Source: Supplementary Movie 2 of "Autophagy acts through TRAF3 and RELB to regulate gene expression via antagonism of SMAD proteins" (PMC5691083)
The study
The authors block autophagy, a pathway that degrades cell contents in lysosomes, in human cancer cells by short-term RNA interference or by permanent CRISPR/Cas9 gene deletion. They then examine cell growth, signalling, gene expression and tumour formation in mice.

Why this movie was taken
It is one of three movies (1-3) accompanying RNA interference against the autophagy genes ATG5 and FIP200 in parental A549 human lung adenocarcinoma cells. The caption gives only the movie number. From the order, this may be the ATG5 siRNA condition, but that is unsure; it could be control or FIP200 siRNA. Single panel, label-free, greyscale; it looks like phase contrast, and the paper uses an Incucyte phase-contrast microscope for similar time-lapse work. There are no fluorescent markers. The printed clock runs from day 1, 15:31 to day 3, 18:31, about 51 h; what its zero refers to is not stated. Some frames are repeats. Scale bar 300 µm.

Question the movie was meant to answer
How do the cells in this culture behave over about two days, in number, shape and survival?

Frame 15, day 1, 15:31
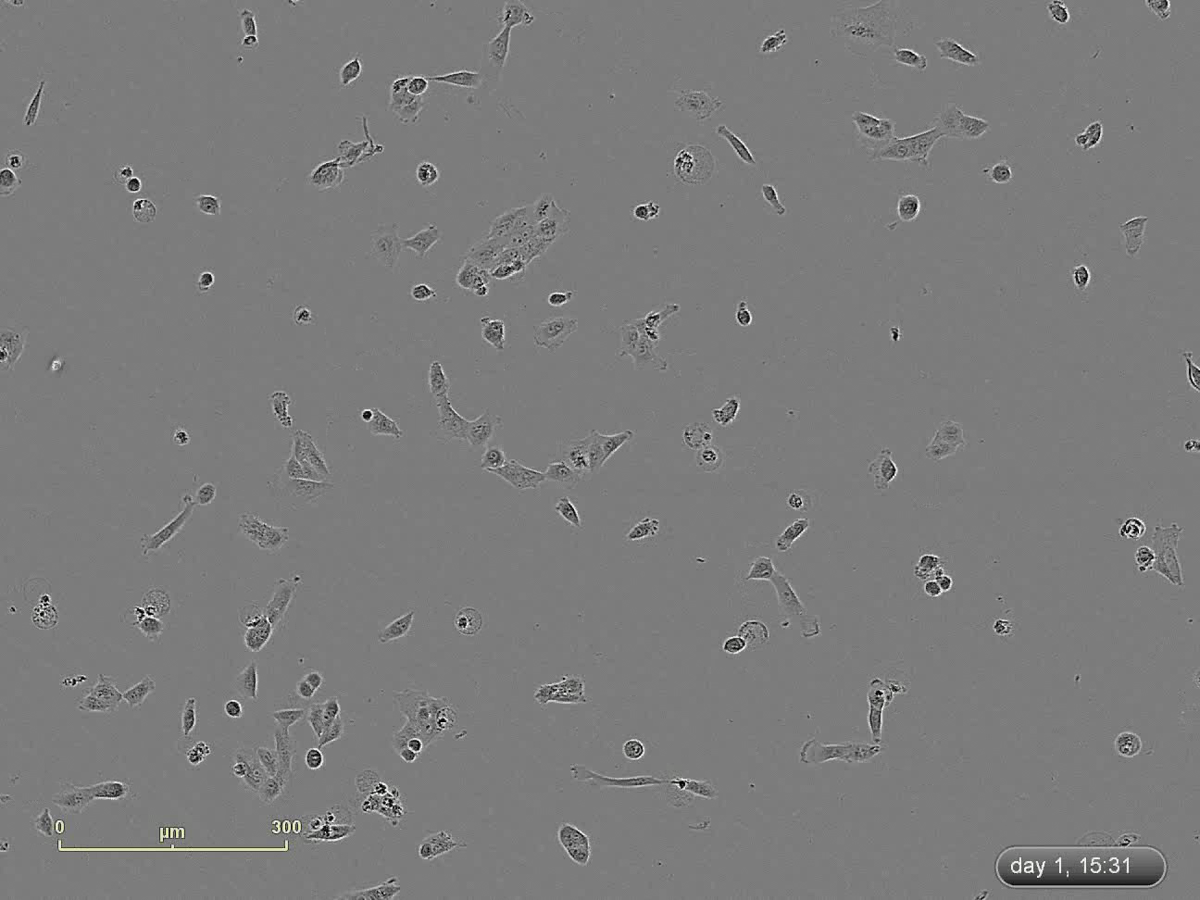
These are A549 cells, a human lung adenocarcinoma line driven by mutant KRAS. Healthy A549 cells grip the plastic through adhesions, spread, crawl, round up to divide and gather into epithelial islands; in other work they double in roughly a day. Autophagy encloses worn proteins and organelles in double membranes and delivers them to lysosomes for recycling. FIP200 helps start that process, and ATG5 helps attach LC3 to the growing membrane. Silencing either one tests whether RAS-mutant cells need this recycling to live and multiply, though which siRNA these cells received is uncertain, and nothing here reports autophagy itself.

The culture is sparse and already mixed in health. Many cells are flat, polygonal or spindle-shaped, and some hold together in chains and small islands, so adhesion and cell-cell contact persist. Others are in trouble: knobbly, fragmented clusters suggest apoptotic blebbing, while pale, swollen spheres around a condensed remnant are probably cells whose membranes have failed. Smooth round cells are ambiguous, since mitosis and early detachment look alike in one frame; a few touching round pairs could be new daughters. Death at this point could reflect the knockdown, transfection toxicity or stress from low-density plating, and a single movie cannot separate these.

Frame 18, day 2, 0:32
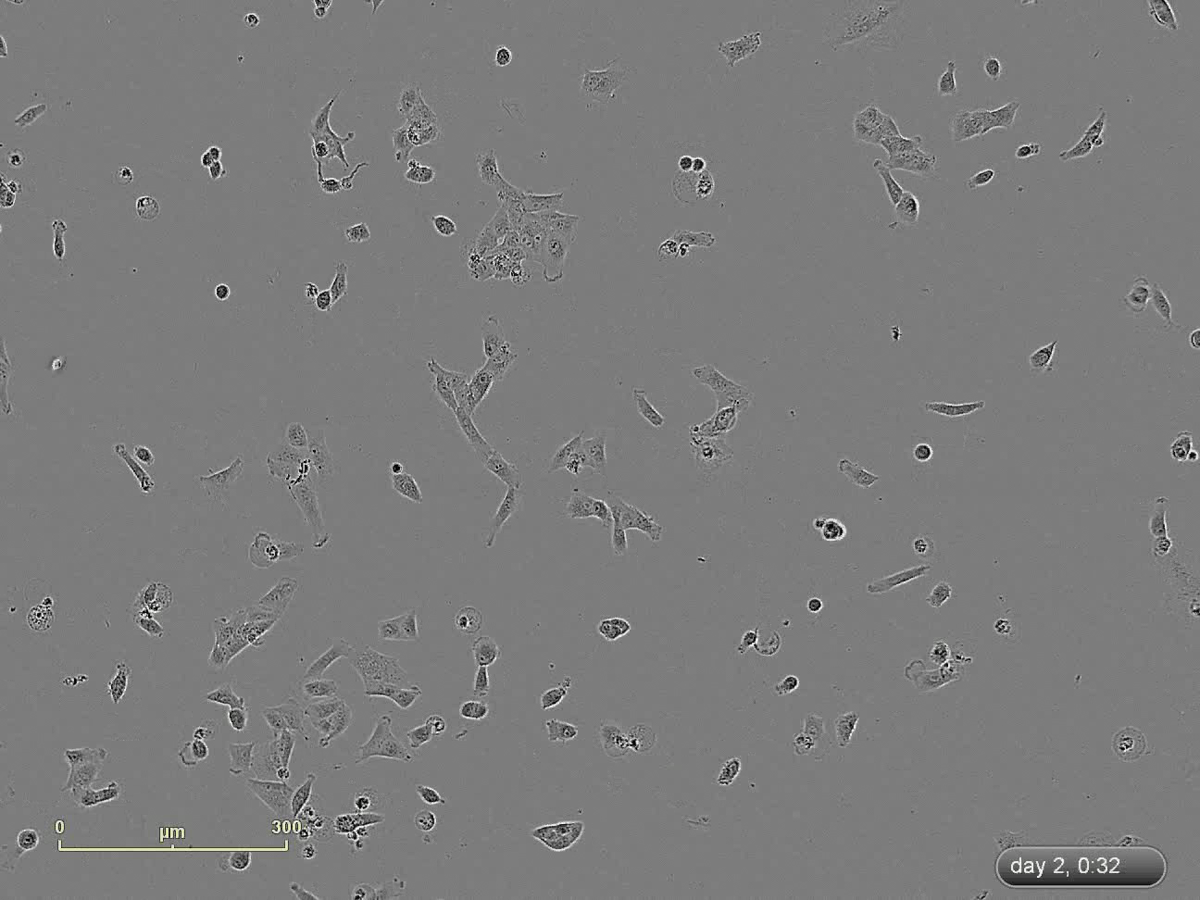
The living cells keep crawling, spreading and regrouping while the dead ones stay put, so over these nine hours the culture shows both turnover and some growth. Adherent cells rebuild their contacts: the central chain breaks up and re-forms, and the group near the scale bar gains more broad, flat cells, which implies working actin, adhesions and junctions. A lone spindle cell becomes compact, then is replaced at the same spot by two matching flat neighbours, probably daughters of one division. The group's gain could combine division with migration.

Several swollen spheres hardly move, supporting the earlier reading that they are corpses. A round cell near the far edge now has a pale, wide halo around its remnant, suggesting fresh membrane failure. Granular fragments also collect along one side of the large island, and dark debris lies among still-spread cells elsewhere. Death is therefore patchy, and its cause remains unresolved.

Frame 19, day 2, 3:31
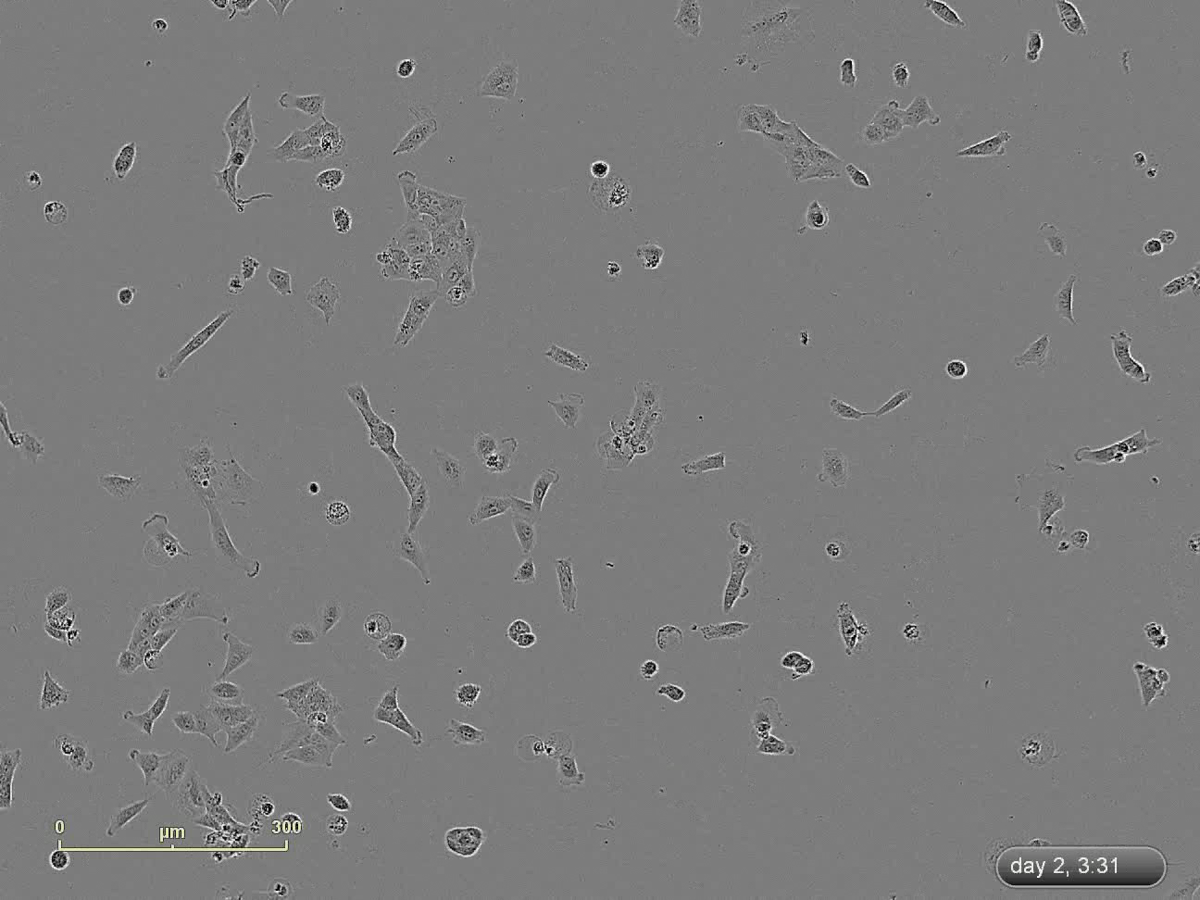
Over these three hours both fates run on side by side: attached cells keep moving and probably dividing, while compromised cells move further toward lysis. Corpses and debris shift together with the whole field, so that displacement is the stage; only movement relative to them counts as crawling. Measured that way, the top of the central chain pulls away toward the large island, and a cell with a ruffled leading edge slides past a swollen corpse, so actin-driven motility is intact.

A single long spindle right of centre is replaced by two slim cells joined end to end, probably daughters of a division completed between frames. Nearby, a smooth round cell gives way to a flat one, so some of the ambiguous round cells were probably alive.

At lower centre a granular cell beside an already burst corpse becomes a second pale balloon around a shrunken remnant, consistent with membrane failure after apoptosis. A short tapered cell above them contracts into a knobbly sphere; blebbing goes with apoptosis but also with mitotic rounding, so its fate is open. Living cells beside them still spread, so death remains patchy.

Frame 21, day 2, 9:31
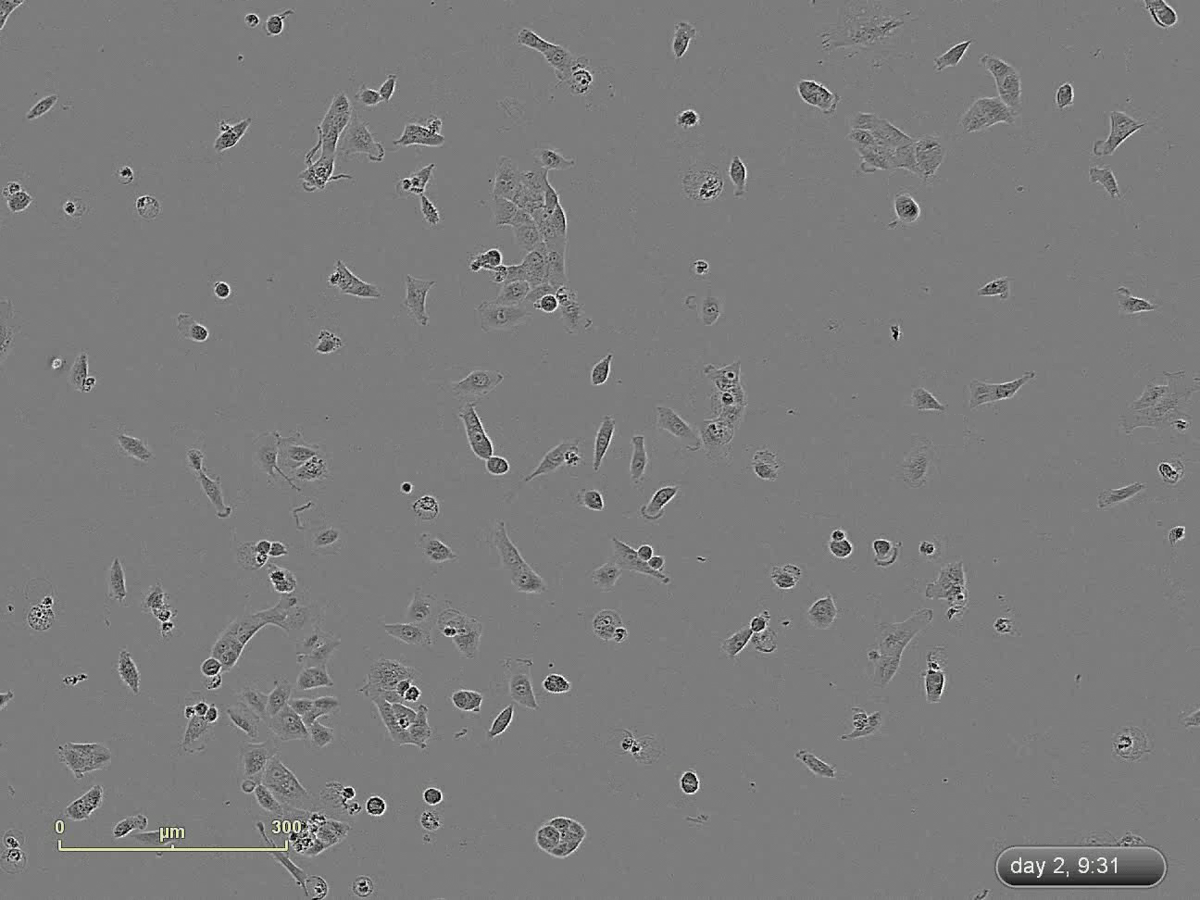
Over these six hours the living cells renew their attachments while more of the compromised ones fail, so the culture neither collapses nor grows cleanly. Judged against corpses and debris, which shift together with the stage, the central chain breaks into shorter pieces and the four-cell cluster beside it disperses into separate cells. Junctions are therefore being remodelled by motile cells, as low density tends to favour in A549. The island above the scale bar becomes a larger sheet of flat cells, including small neighbours that are probably recent daughters, although nearby cells may also have joined.

Touching round pairs, earlier read as possible daughters, do not share one fate. One in the lower centre becomes a pale, granular sphere with a dark fragment, so it was probably dying; another, to its right, seems to give way to broad, flat cells. The knobbly cell whose fate was open had become two touching round cells by day 2, 6:31 and is now one smooth, compact body, so it probably divided and its daughters stayed pressed together. Knobbly dark bodies now sit on or beside spread cells in several lower-left groups, suggesting apoptotic fragments from neighbours. What triggers these deaths remains unresolved.

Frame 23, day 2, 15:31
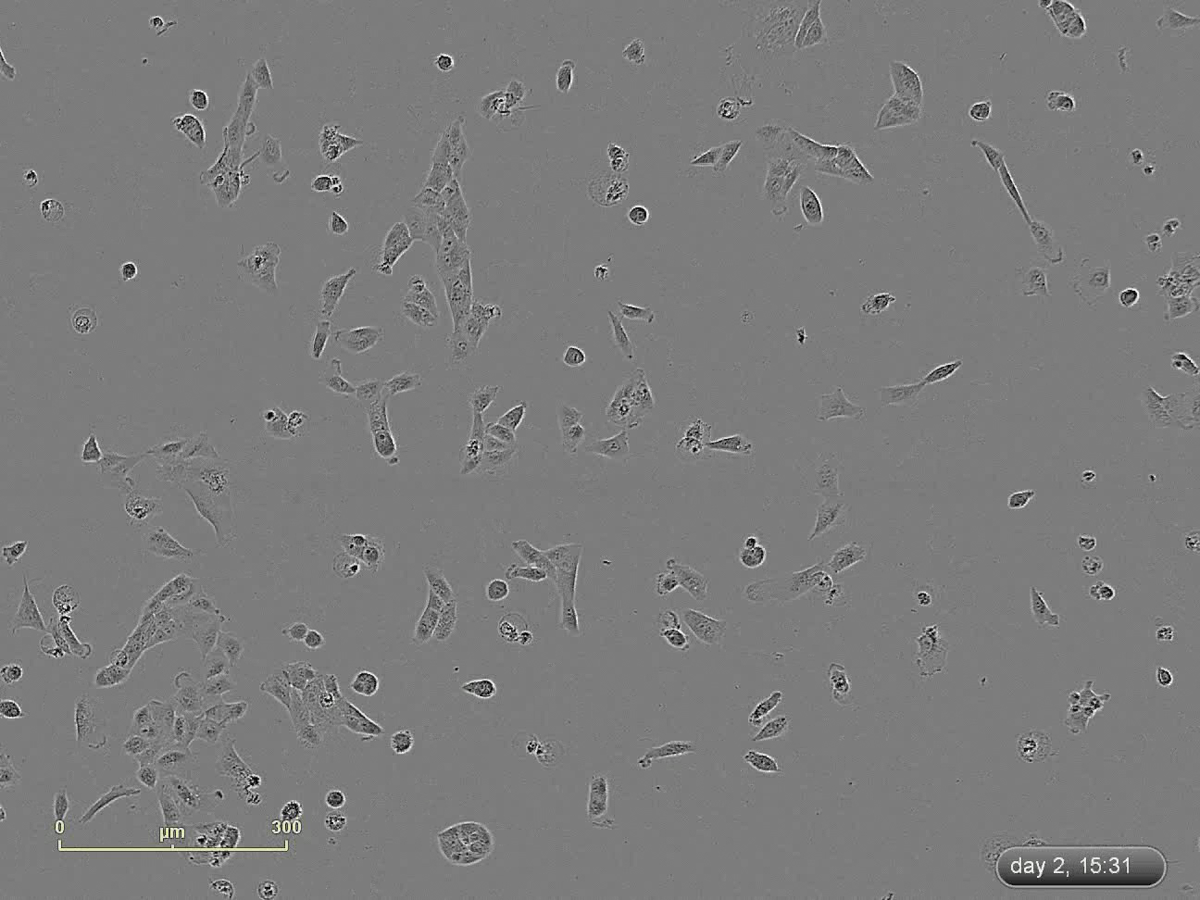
Growth and death continue together, but the living cells now gather more than they scatter. Judged against the corpses, which mark a stage shift, the large upper island elongates into a narrow column. Separate spindles below it assemble into a compact group, and another small branched group forms beside them. The dispersal noted earlier was therefore temporary: these cells still crawl and remake contacts, as epithelial cells with working actin and adhesions would.

Division shows most clearly beside a tight, smooth-edged colony at lower centre: a cell that was round with a band across its middle six hours ago elongates and is now two joined cells, so mitosis was completed and the daughters are respreading. A lone spindle in the lower left, still flat three hours before, gives way to two touching, similarly sized round cells, probably two more new daughters.

Death also advances. The granular sphere with a dark fragment in the lower centre has become a pale balloon around clumped remnants, consistent with membrane failure after apoptosis. Granules lie over a broad spread cell at left, perhaps neighbour debris, though whether it is engulfed cannot be told. The culture thus tolerates continuing losses, cause unknown, without losing its ability to regroup.

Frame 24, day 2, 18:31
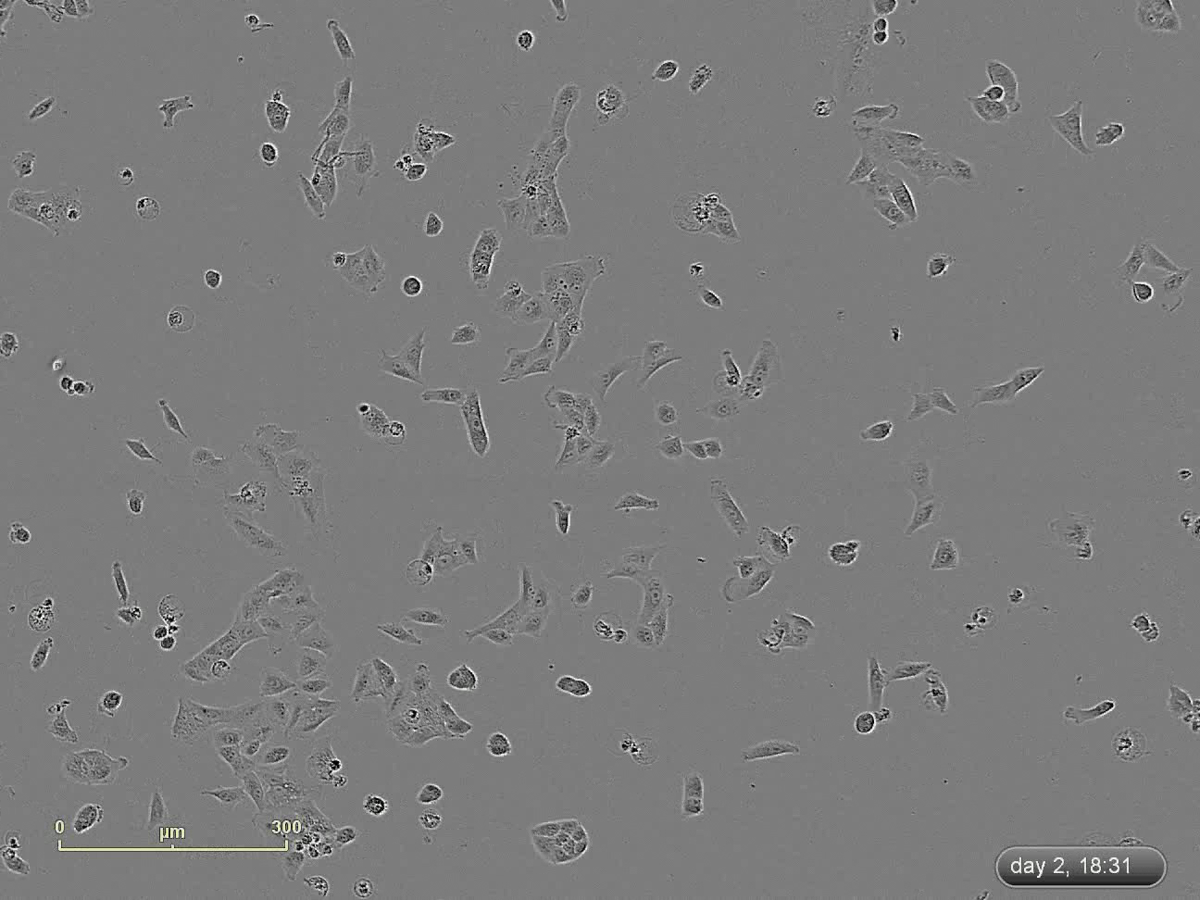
The division inferred three hours ago now looks complete: the two touching round cells beside the lower-left islands have become two separate spindles of similar size. They have left mitotic rounding and spread, so at least some cells still finish division and rebuild adhesions. At upper right, a round cell gives way to a flat triangular one, probably by respreading, while a smooth round cell now sits between two flat neighbours; it could be mitotic or dying.

Measured against corpses that mark another stage shift, the central column splits into two groups, so the recent gathering is also reversible. The lower-left sheets instead stay together and flatten, with broader, thinner cells.

In a small group left of centre, a compromised member is now a pale balloon with a dark crescent, consistent with membrane failure, while its living neighbours spread. Losses thus remain local and do not prevent nearby cells from adhering; their cause is still unresolved.

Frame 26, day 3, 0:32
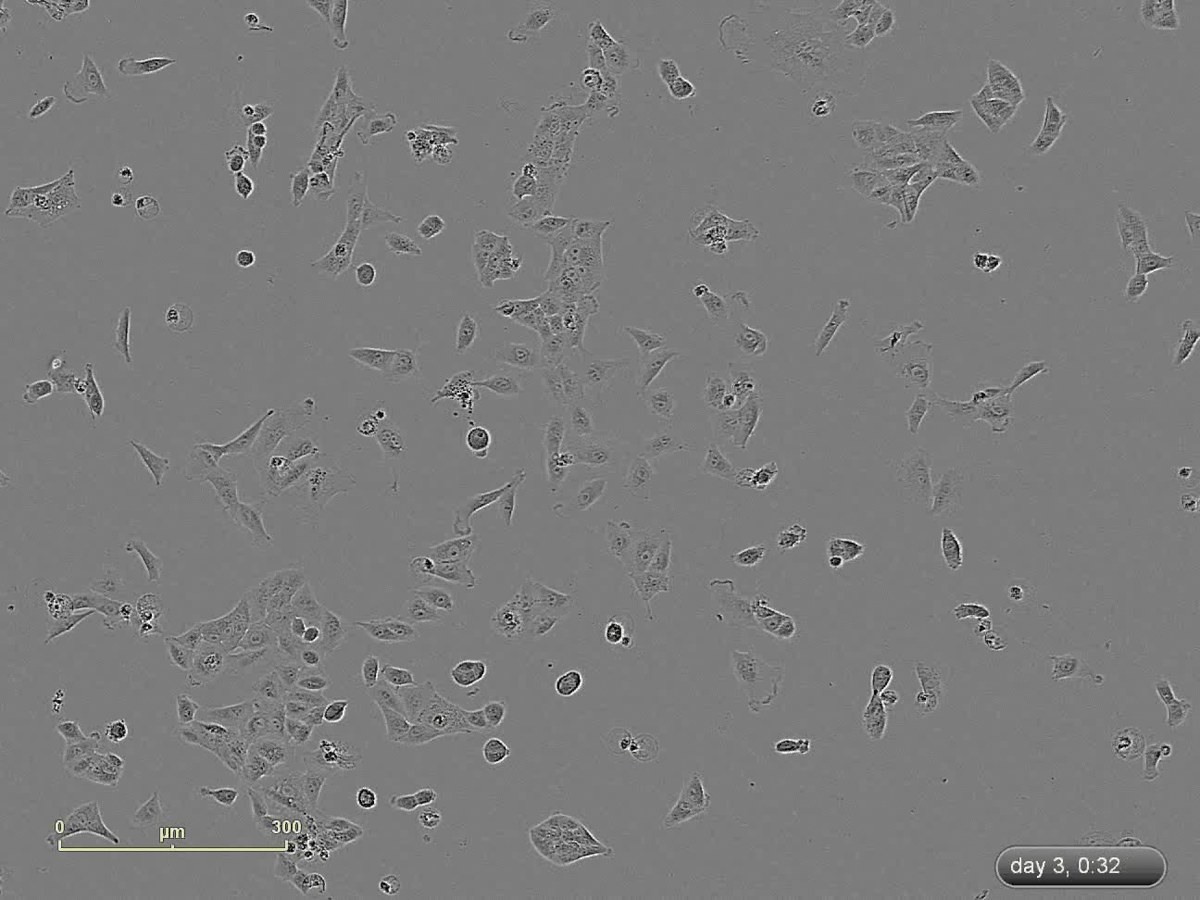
The living cells are still gaining ground: motile epithelial cells close gaps and respread, while other cells die nearby. The two halves of the central column rejoin into one strip, and the lower-left islands pack with small polygonal cells until they nearly meet, through division, arrivals or both. Below the column, several compact and round cells flatten into a loose, thin patch, so their actin and adhesions still work.

The smooth round cell I left undecided at upper right is gone, replaced by flat polygonal cells in a tight group. It was probably alive and dividing, although I cannot see the division itself.

Death remains local but can be quick. Left of the central patch, where elongated cells were still attached three hours earlier, a clump of fragments now adjoins a spread cell, consistent with apoptosis. A round cell beside it, probably another member of the same chain, still seems to show an intact nucleus with a nucleolus. That argues against mitosis, when the nuclear envelope is gone, and favours a cell that has contracted or lost its grip; whether it will die is open. A small upper-left cluster has become almost wholly granular. The cause of these losses remains unresolved.

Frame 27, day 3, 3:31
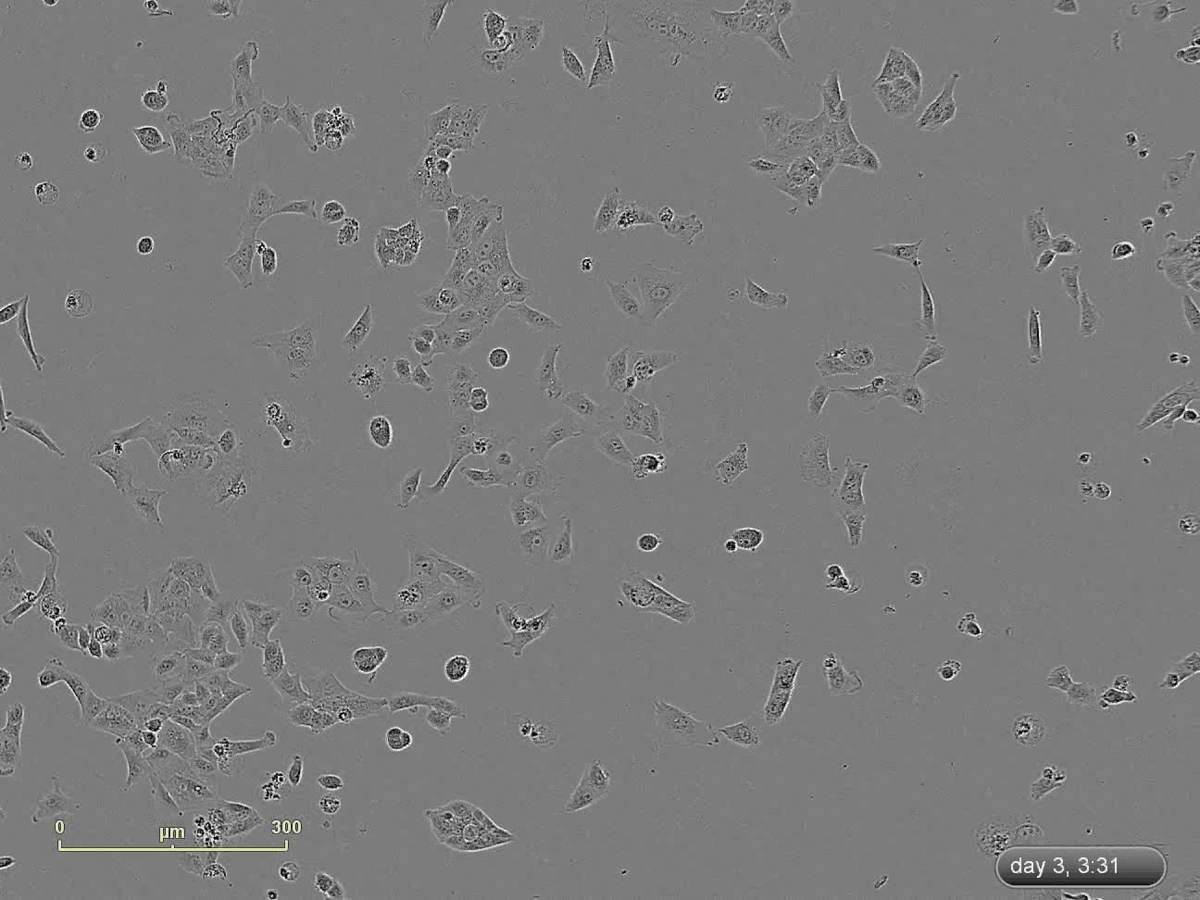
Attached cells again turn loose groups into larger islands, while round bodies prove to be several different things. Judged against corpses, which mark another stage shift, separate pairs right of the lower-left islands gather into one flat group around a granular remnant. A string of cells now links the island to the group below them, so migration and junction formation continue. The central strip, however, loses its top again.

Two small round cells on the upper part of that island give way to flat ones, probably daughters respreading. Near the scale bar, a touching pair separates into two compact cells, but a smooth round neighbour breaks into granular fragments, consistent with apoptosis.

The round cell left of the central patch has become oval and keeps its visible nucleus, so three hours of rounding reflects weak adhesion or early death rather than ordinary mitosis, which usually takes about an hour. Farther down, one round cell becomes two-lobed, probably dividing. Two larger bodies beside it keep smooth outlines but look textured inside, and one grew from a pair that stayed together; these are probably tight clusters of a few cells, not single rounded ones.

